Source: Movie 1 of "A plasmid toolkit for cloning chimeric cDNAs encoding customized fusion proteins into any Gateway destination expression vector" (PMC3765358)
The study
The authors build a set of plasmids for joining a protein of interest to exchangeable modules, such as fluorescent proteins or epitope tags, at either end. They test the set by expressing several fusion proteins in transiently transfected cultured cells.

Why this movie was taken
It is an example of using one of the fusions to follow a protein in a living cell. A mouse Raw264.7 monocyte was transiently transfected with a vector encoding the receptor PAR-2 (proteinase-activated receptor 2), with a V5-6xHis tag at its N-terminus and the far-red fluorescent protein mKate2 at its C-terminus. Red shows where the fusion protein is. The PAR-2-specific agonist AC55541 (5 µM) was added right at the start. Single panel, live confocal imaging with a 63X objective, one image about every 20 s; the printed clock runs from 0 to 54 min after adding the agonist. No scale bar is given. A separate movie shows the same cell before the agonist.

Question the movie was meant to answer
Does the distribution of the PAR-2 fusion protein in the cell change over time after the agonist is added, and if so, how?

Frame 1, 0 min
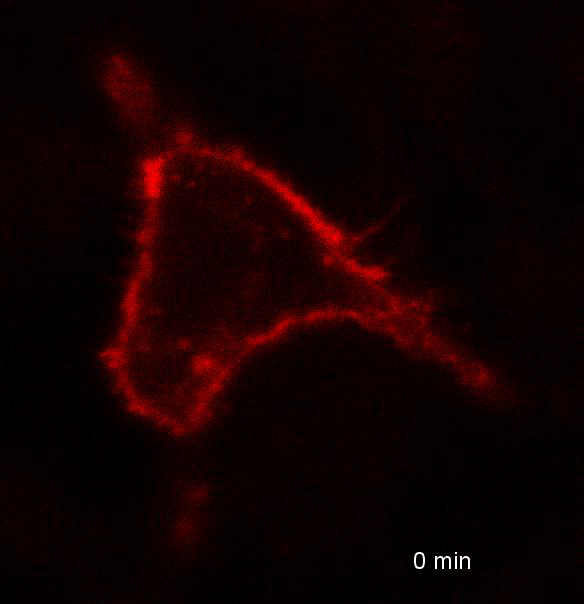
PAR-2 in this macrophage-like cell sits mainly at the plasma membrane, the distribution expected of a surface receptor that has not yet responded to its agonist. The fusion protein outlines the cell body and its tapering processes, including a fine filopodium or retraction fibre. The interior is dim, apart from a few small puncta and one larger body in the narrow lobe near the membrane. These are probably endosomes or secretory compartments holding newly made or constitutively cycling receptor; one marker cannot separate them. All are present in the 11 min recorded before the agonist, so they are the baseline.

PAR-2 is a G-protein-coupled receptor. Proteases such as trypsin or tryptase normally cut its extracellular N-terminus, exposing a tethered ligand that activates the same molecule. AC55541 activates it without that cut. In other cells, active PAR-2 signals through Gq and calcium, is phosphorylated, recruits β-arrestin and enters by clathrin- and dynamin-dependent endocytosis, then largely goes to lysosomes; in CHO cells uptake is detectable at 5 min and maximal by about 15 min (PMC3226677). mKate2, on the cytosolic tail, should travel with the receptor.

The experiment therefore tests whether agonist moves PAR-2 from surface to vesicles. Internalization should dim the rim as puncta multiply. Bleaching could also dim the rim but would not add puncta; a shift of focus could do both, so a lasting rise at several sites is the evidence to look for.

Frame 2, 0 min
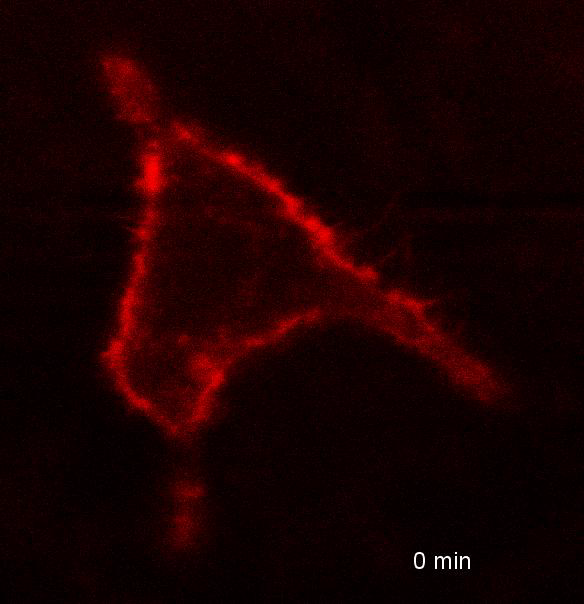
PAR-2 has not visibly begun to internalize: less than a minute after the agonist, the receptor still outlines the cell, the rim is about as bright as before, and no new puncta have entered the cytoplasm. Receptor signalling may already be under way, since in other cells Gq and calcium responses follow agonist within seconds, but this fusion reports only where the receptor is. Endocytosis needs further steps and usually takes minutes to become visible.

The upper corner of the cell body now opens toward its process, both that process and the lower one show more signal, and the thin filopodium and small puncta near the upper corner have faded. These changes together probably reflect a slightly different optical section, perhaps with some membrane movement. The membrane opposite the concave edge looks more beaded, which could be early receptor clustering, but small ruffles or microvilli would look the same. The larger body in the narrow lobe persists, so it remains part of the baseline.

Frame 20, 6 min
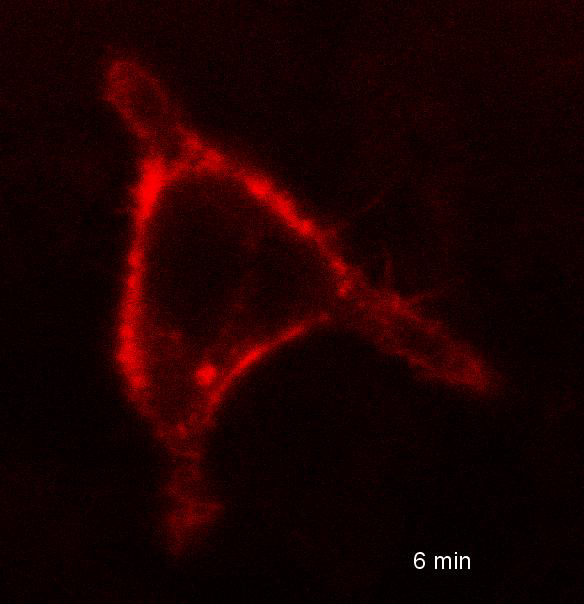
PAR-2 remains mostly at the plasma membrane six minutes after agonist, with no redistribution that can yet be separated from baseline. The large body in the narrow lobe, diffuse at the start, becomes compact and distinctly brighter by about 3 min and stays so. It was just as compact and almost as bright in the first 4 min of the pre-agonist recording, then blurred before any agonist arrived, so it has probably come back into the optical section rather than gained receptor.

Small puncta also lie at the base of the lobe and just inside the membrane where the long process joins the body. They are candidate endosomes, but similar puncta come and go before agonist and their overall number has not risen. The central cytoplasm stays dark. The concave edge and the membrane opposite it become brighter rather than dimmer, as parts of the rim already had before agonist, so a change of section contributes and any uptake is still too small to see.

The cell is also changing shape or height: the lobe's closed tip now begins to open into its process, whose end has broadened, and the concave edge is smoother, probably through actin-driven remodelling. The lobe stayed closed throughout the 11 min before agonist, so this change follows the agonist in time, although one cell cannot show that PAR-2 caused it.

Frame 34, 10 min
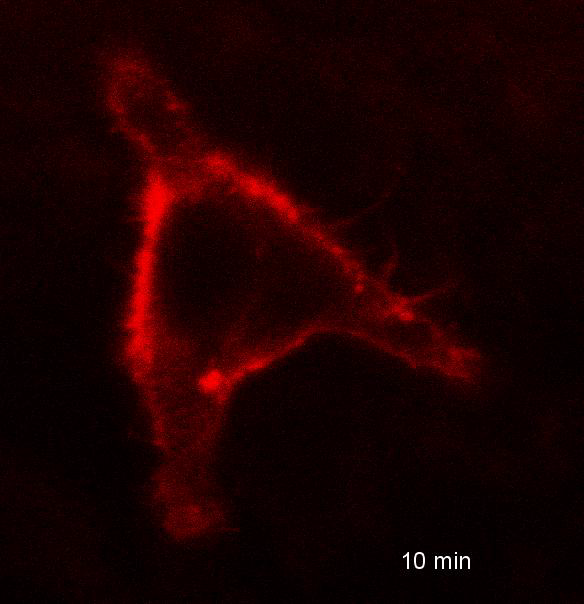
PAR-2 has not moved into vesicles in bulk by 10 min, but its surface pool is starting to redistribute along the membrane. The bright stretch of the straight membrane between the upper corner and the long process shortens to about 60% of its starting length, retreating from the process end towards the upper corner, and the rest of that membrane dims. Over the same minutes the membrane opposite the concave edge stays bright, smooths and becomes more intense. Before agonist the bright stretches stayed in place. Lateral movement of receptor-rich membrane, perhaps carried by contraction of the actin cortex, would explain the pattern; local endocytosis could add to the dimming.

The central cytoplasm remains dark and the number of puncta has not risen above baseline. A few appear under the upper corner just after 6 min but do not last, and those at the lobe base also disappear. One punctum near the base of the long process persists and is a better endosome candidate. The large body stays bright and comes to abut the concave membrane.

The cell keeps changing shape: the lobe broadens into its process and the long process's tip draws back slightly, probably through actin remodelling. A faint line divides the dark interior into two zones, probably the envelopes of two nuclear lobes or two nuclei, with some receptor in the connected ER.

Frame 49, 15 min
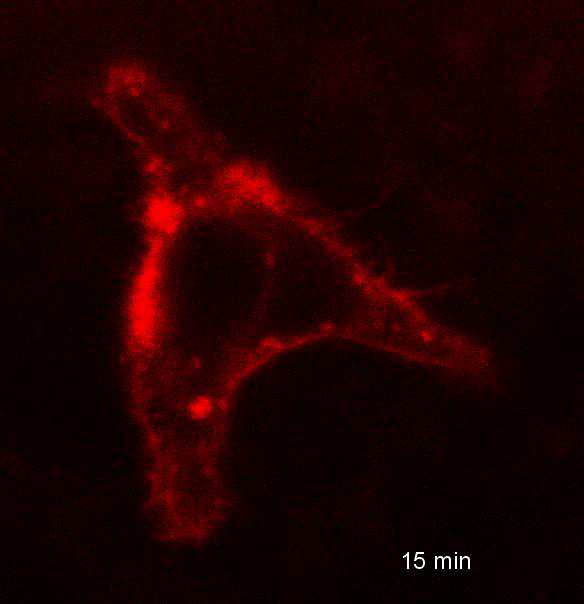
PAR-2 now appears to be entering vesicles, the first redistribution that occurs at several sites and persists. From about 13 min, puncta accumulate in the long process, in the upper process and beneath the upper corner, along the concave membrane and in the lobe. Resolvable puncta rise from about 30-35, the level before and just after agonist, to nearly 50, and most sites remain populated at 15 min. They are probably endosomes filling with agonist-activated receptor, which fits the time course of PAR-2 uptake in CHO cells (PMC3226677), although this marker does not show the route.

The surface pool is drawing together at the same time. The bright stretch of the straight membrane has shrunk to a broad granular patch at the upper corner, leaving the membrane toward the long process at about half its starting brightness. The band opposite the concave edge shortens from both ends and a separate bright clump sits above it at the base of the upper process. Bright features slide gradually into these patches, so lateral flow of receptor-rich membrane probably contributes alongside endocytosis; ruffling or vesicles crowding under the membrane could add to the granular texture. Much receptor remains at the surface.

The large body pulls away from the concave membrane into the lobe's cytoplasm, so an enclosed compartment is now likelier than a membrane fold. A punctum persists on the line between the two dark zones from about 12 min, probably a perinuclear vesicle.

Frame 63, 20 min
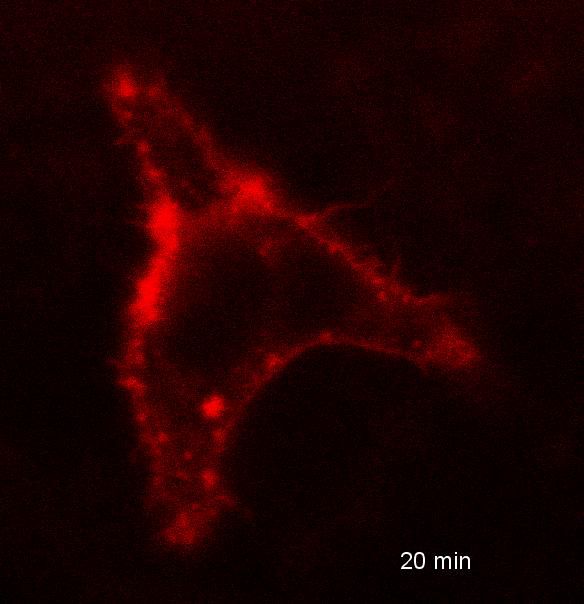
PAR-2 uptake seems to continue locally rather than sweep through the cell. The lobe shows it best: by 20 min several discrete puncta lie in its cytoplasm beyond the large body, probably endosomes carrying internalized receptor, and others remain in the upper process. The large body itself stays bright and compact inside the lobe, supporting an enclosed compartment. The puncta in the long process thin out after about 16 min, so vesicles are moving, fusing or leaving the section rather than simply accumulating.

Surface receptor is falling on some faces and concentrating on another. The concave membrane thins to a faint line at roughly half its 6-10 min brightness, while the band opposite it stays intense and the clump above slides down to meet it by 20 min. This continues the drawing-together of receptor-rich membrane towards one side. Below the band, the membrane becomes beaded, either from receptor clusters and vesicles just beneath it or from small ruffles.

The perinuclear punctum and line fade while haze spreads over the dark zone, probably because the nucleus or the section shifted. The long process draws back and its tip broadens, suggesting continuing actin remodelling.

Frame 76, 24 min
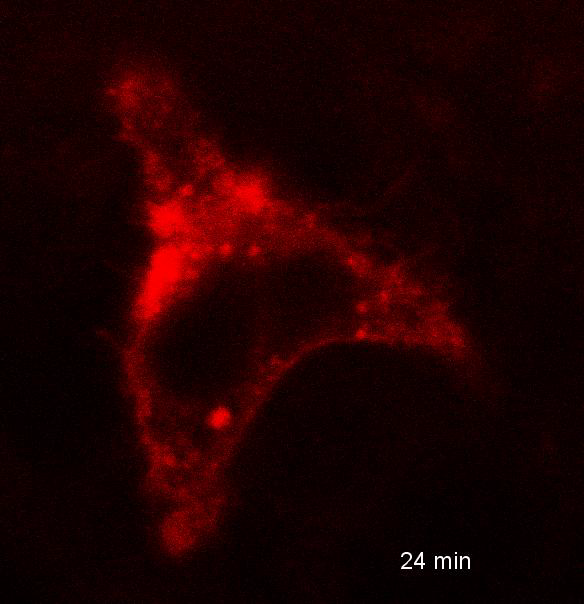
PAR-2 now lies deeper in the optical section, which looks like further internalization but comes with a change in what the section contains. From about 22 min the cytoplasm between the two bright clumps at the base of the upper process fills with signal. By 24 min distinct puncta line the adjacent border of the dark, presumably nuclear, zone, and others collect where the long process joins the body. The puncta are probably endosomes moving inward, as microtubule motors carry them in other cells. Total receptor signal in the section rises by about a sixth between 21 and 25 min, more than moving existing in-section receptor inward can explain, so this region of the cell is probably also thickening or rising into focus. Golgi or newly made receptor could contribute to the haze, since one marker cannot tell them apart.

The straight membrane between the upper corner and the long process loses its remaining crisp line and turns granular, consistent with local surface loss, although a tilted section through ruffled membrane would look similar. Surface receptor persists along the thin concave edge and in the opposite band, which thickens inward and separates again from the upper-corner clump. In the narrow lobe, the large body stays compact while several small puncta blur into haze, so accumulation remains uneven across the cell.

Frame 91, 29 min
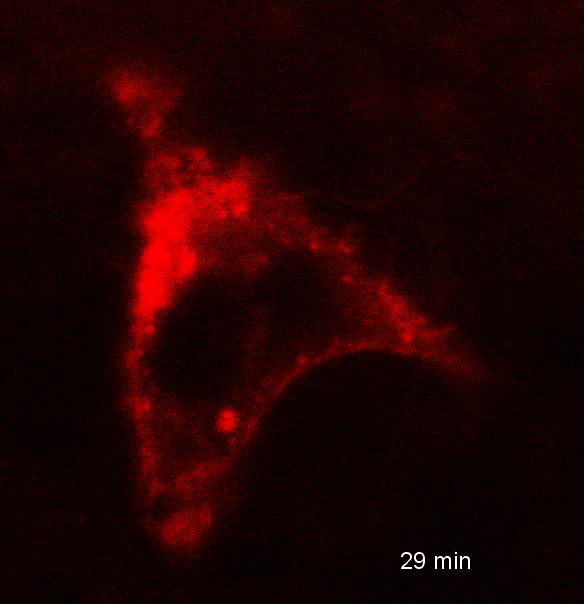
PAR-2 is now concentrating into one large mass beside the nuclear zone, on the side opposite the concave edge. The surface band and the clump above it stay distinct until about 27 min, then join as the mass thickens and bulges inward; the strongly bright area more than doubles between 24 and 28 min. These patches have been converging along the membrane for many minutes, and the mass still reaches the cell edge, so it is probably built largely from receptor-rich surface membrane gathered and folded where the cell rounds up. Endosomes may add to it: the puncta that lined the nuclear border dwindle from three to one or two by 26 min, the last of them next to the band, and are gone as separate spots by 28 min, but their entry into the mass is not seen.

Elsewhere, puncta at the base of the long process and in the narrow lobe come and go within a minute or two, as mobile carriers would. The concave membrane, a smooth faint line at 24 min, becomes beaded by 29 min without dimming further, consistent with receptor clustering or vesicles just beneath it. The large body persists. The upper process narrows at its neck, so remodelling continues.

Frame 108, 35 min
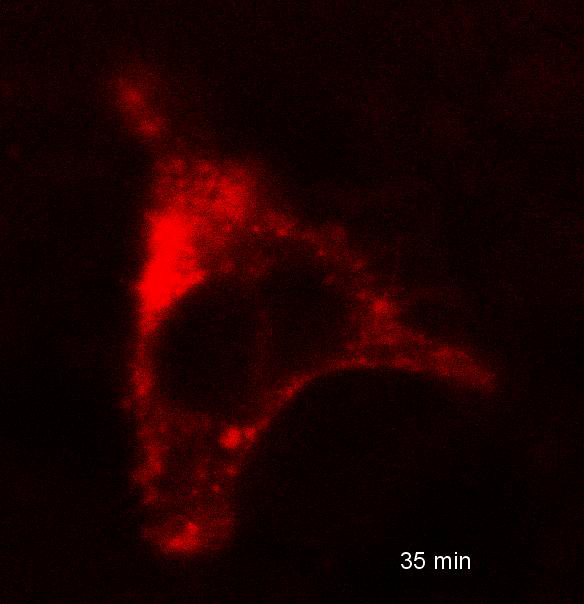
PAR-2 is now split between a dense pool at one edge beside the nucleus and many small carriers. The large mass pulls into a compact wedge whose inner edge follows the nuclear border, while its upper part becomes dimmer and granular. Its outer face stays on the cell edge throughout, so gathered and folded surface membrane still fits best; endosomes clustered near the Golgi, or newly made receptor, may contribute.

Vesicle traffic shows best near the lobe. A bright punctum on the concave membrane at 33 min is followed at 34 min by one close to the large body, and by 35 min the two nearly touch. This is probably one endosome approaching, perhaps to fuse, but merging is not seen. Several discrete puncta also fill the lobe, and one persists at the base of the long process from 33 min.

The faint line seen since the early minutes again clearly divides two dark zones, so it may separate two nuclei or nuclear lobes rather than mark one outer nuclear edge. Surface receptor remains along the concave membrane, so internalization is still incomplete.

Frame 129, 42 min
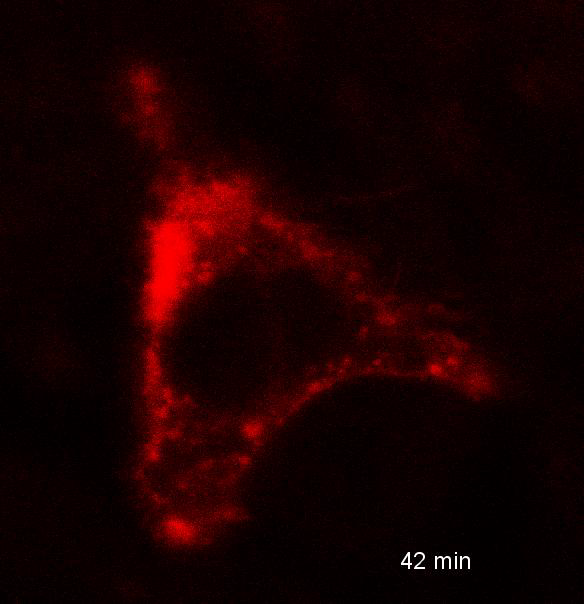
PAR-2's vesicular pool holds roughly steady across the cell but keeps shifting place, while the dense mass loses its inner part. The mass narrows from a wedge to a band along the cell edge. At 38 min a short prong still reaches from it along the nuclear border; by 39 min this is gone, and by 42 min a few separate puncta lie there. Endosomes may be budding or dispersing from the mass, but a shifting membrane fold could also do this. The remaining band hugs the edge, as surface membrane would.

Puncta are again frequent in the long process from 35-38 min, with a pair near its tip by 42 min. The concave membrane becomes studded with puncta, probably endosomes just beneath it or receptor clusters within it. In the lobe, bright puncta at 37-39 min give way to a hazier network, so carriers there remain mobile, and a bright patch forms at the lobe's far tip from about 39 min, either clustered vesicles or folded membrane. The large body persists; its small neighbour is no longer distinct after 35 min, but fusion cannot be confirmed.

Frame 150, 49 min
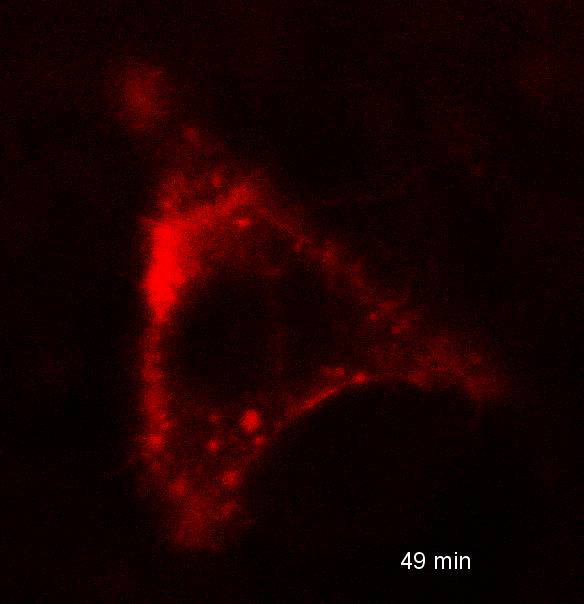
PAR-2 in the narrow lobe is held in discrete vesicles again: the hazy network at 42 min resolves into several bright bodies by 48-49 min. Their number has not clearly fallen, so mobile endosomes coming back into the section explain this as well as fusion and maturation would. The large body rounds up and stands clear of the concave membrane from about 46 min, consistent with an enclosed compartment. Some of these could be late endosomes or lysosomes, the usual destination of activated PAR-2 in other cells (PMC3226677), but no marker here identifies them.

At the upper corner, the dense clump thins from about 45 min, and separate puncta appear toward the upper process by 48 min, perhaps as receptor enters carriers or folded membrane flattens. A punctum beside the dense band at 43-44 min is no longer distinct by 45 min; fusion is not resolved.

The concave membrane returns from a studded edge to a smoother, brighter line, so its earlier beading was not lasting surface loss. With that line and the dense band remaining, redistribution is still incomplete.

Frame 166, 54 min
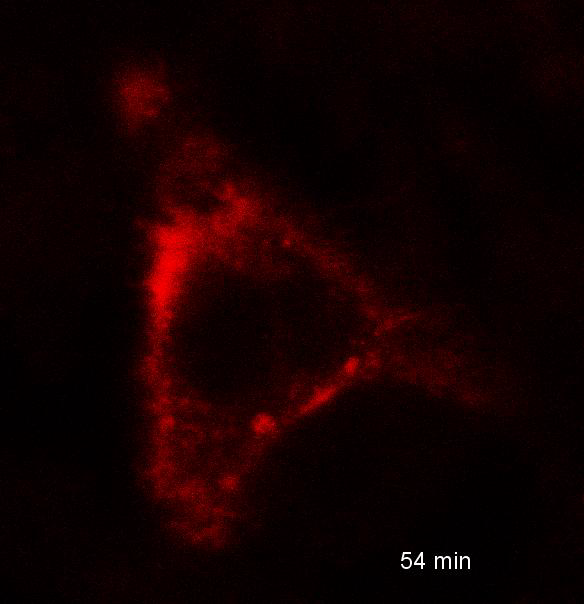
PAR-2 ends the recording still divided between surface and vesicles, so 54 min of agonist has redistributed it only partly. The dense band narrows and dims by 53-54 min, while the large body and concave membrane stay bright. Uniform bleaching alone would not explain that; receptor may be dispersing, or folded membrane may be flattening or leaving the section. Resolvable puncta also fall towards the starting number as the section dims, so fewer visible vesicles here need not mean that receptor has returned to the surface.

Puncta line the nuclear border facing the straight membrane between 50 and 53 min, and others gather where the concave membrane meets the long process from about 51 min. These are probably endosomes confined to the thin cytoplasm around the nucleus. The long process dims and its base narrows, consistent with remodelling or a change in height.

The large body moves back beside the concave membrane by 50 min, and a small neighbour is no longer separate by 51 min; fusion remains possible but unresolved. Most other lobe vesicles give way to haze, so they remain mobile or leave the section rather than building into lasting large compartments.

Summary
PAR-2 is a G-protein-coupled receptor that activation normally moves from the plasma membrane into endosomes; in other cells this uses β-arrestin, clathrin and dynamin, and in CHO cells uptake is maximal by about 15 min (PMC3226677). mKate2 on its cytosolic tail reports location, not signalling. At 0 min the receptor outlines this macrophage-like cell, with few internal puncta and one larger body, as in the 11 min before agonist. It stays mainly at the surface through 10 min, while the lobe opens into its process. From about 6 min, bright stretches of membrane shorten and draw together toward the side opposite the concave edge, and the straight membrane dims by about half by 15 min. Puncta jump from about 30-35 to nearly 50 at about 13 min and stay numerous to about 45 min. The converging surface patches join into a dense mass beside the nucleus by 29 min, a wedge by 35 min and an edge band by 42 min, which dims by 53-54 min. Puncta come and go throughout, as moving carriers would, and some receptor remains at the surface.

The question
Yes, the distribution changes: PAR-2 goes from a mostly continuous surface outline to a mixture of surface signal, puncta and a dense pool on one side. The 0 and 10 min frames show the mainly surface pattern; 15, 24 and 35 min show the change best; 54 min shows that it is incomplete and uneven. Before agonist the same cell keeps its outline, its lobe closed and its bright stretches in place for 11 min, so the change follows the agonist. The movie answers this clearly for redistribution, but only partly for agonist-driven internalization. Receptor moving along the surface, shape change and focus all contribute: signal in the section rises by about a sixth between 21 and 25 min, so material entered it. Total surface receptor was not measured, this is one cell, and no vehicle control of equal length is shown, so the link to AC55541 is well supported in time but not proven.

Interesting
1. Receptor-rich membrane converges on one side of the cell before and during vesicle formation, building a mass that stays on the edge. This resembles capping by a contracting cortex; clustered endosomes or a Golgi pool may add to it. The convergence is clear, its cause uncertain. Z-stacks with a membrane dye, Rab5, Rab11 and Golgi markers, plus myosin inhibition, would separate these.

2. The large body is present and compact before agonist, blurs, and is sharp again by 3 min, so that brightening is probably focus rather than uptake. It can be followed, moving on and off the concave membrane, to 54 min. It may be a long-lived late endosome, lysosome or macropinosome. I am fairly confident it is one enclosed compartment, but not of its type. Rab7, LAMP1 and dextran labelling would test this, and photobleaching it would show whether receptor still arrives.

3. Fine protrusions at the long process are most abundant at the start of the pre-agonist recording and already thinner when the agonist is added, so their loss cannot be ascribed to it; one long fibre is still visible at 24 and 29 min. The opening of the lobe, by contrast, happens only after agonist. PAR-2 signalling might remodel actin, as in other cells, but confidence is low in a single cell. LifeAct imaging in 3D, with vehicle and a PAR-2 antagonist, would test it.

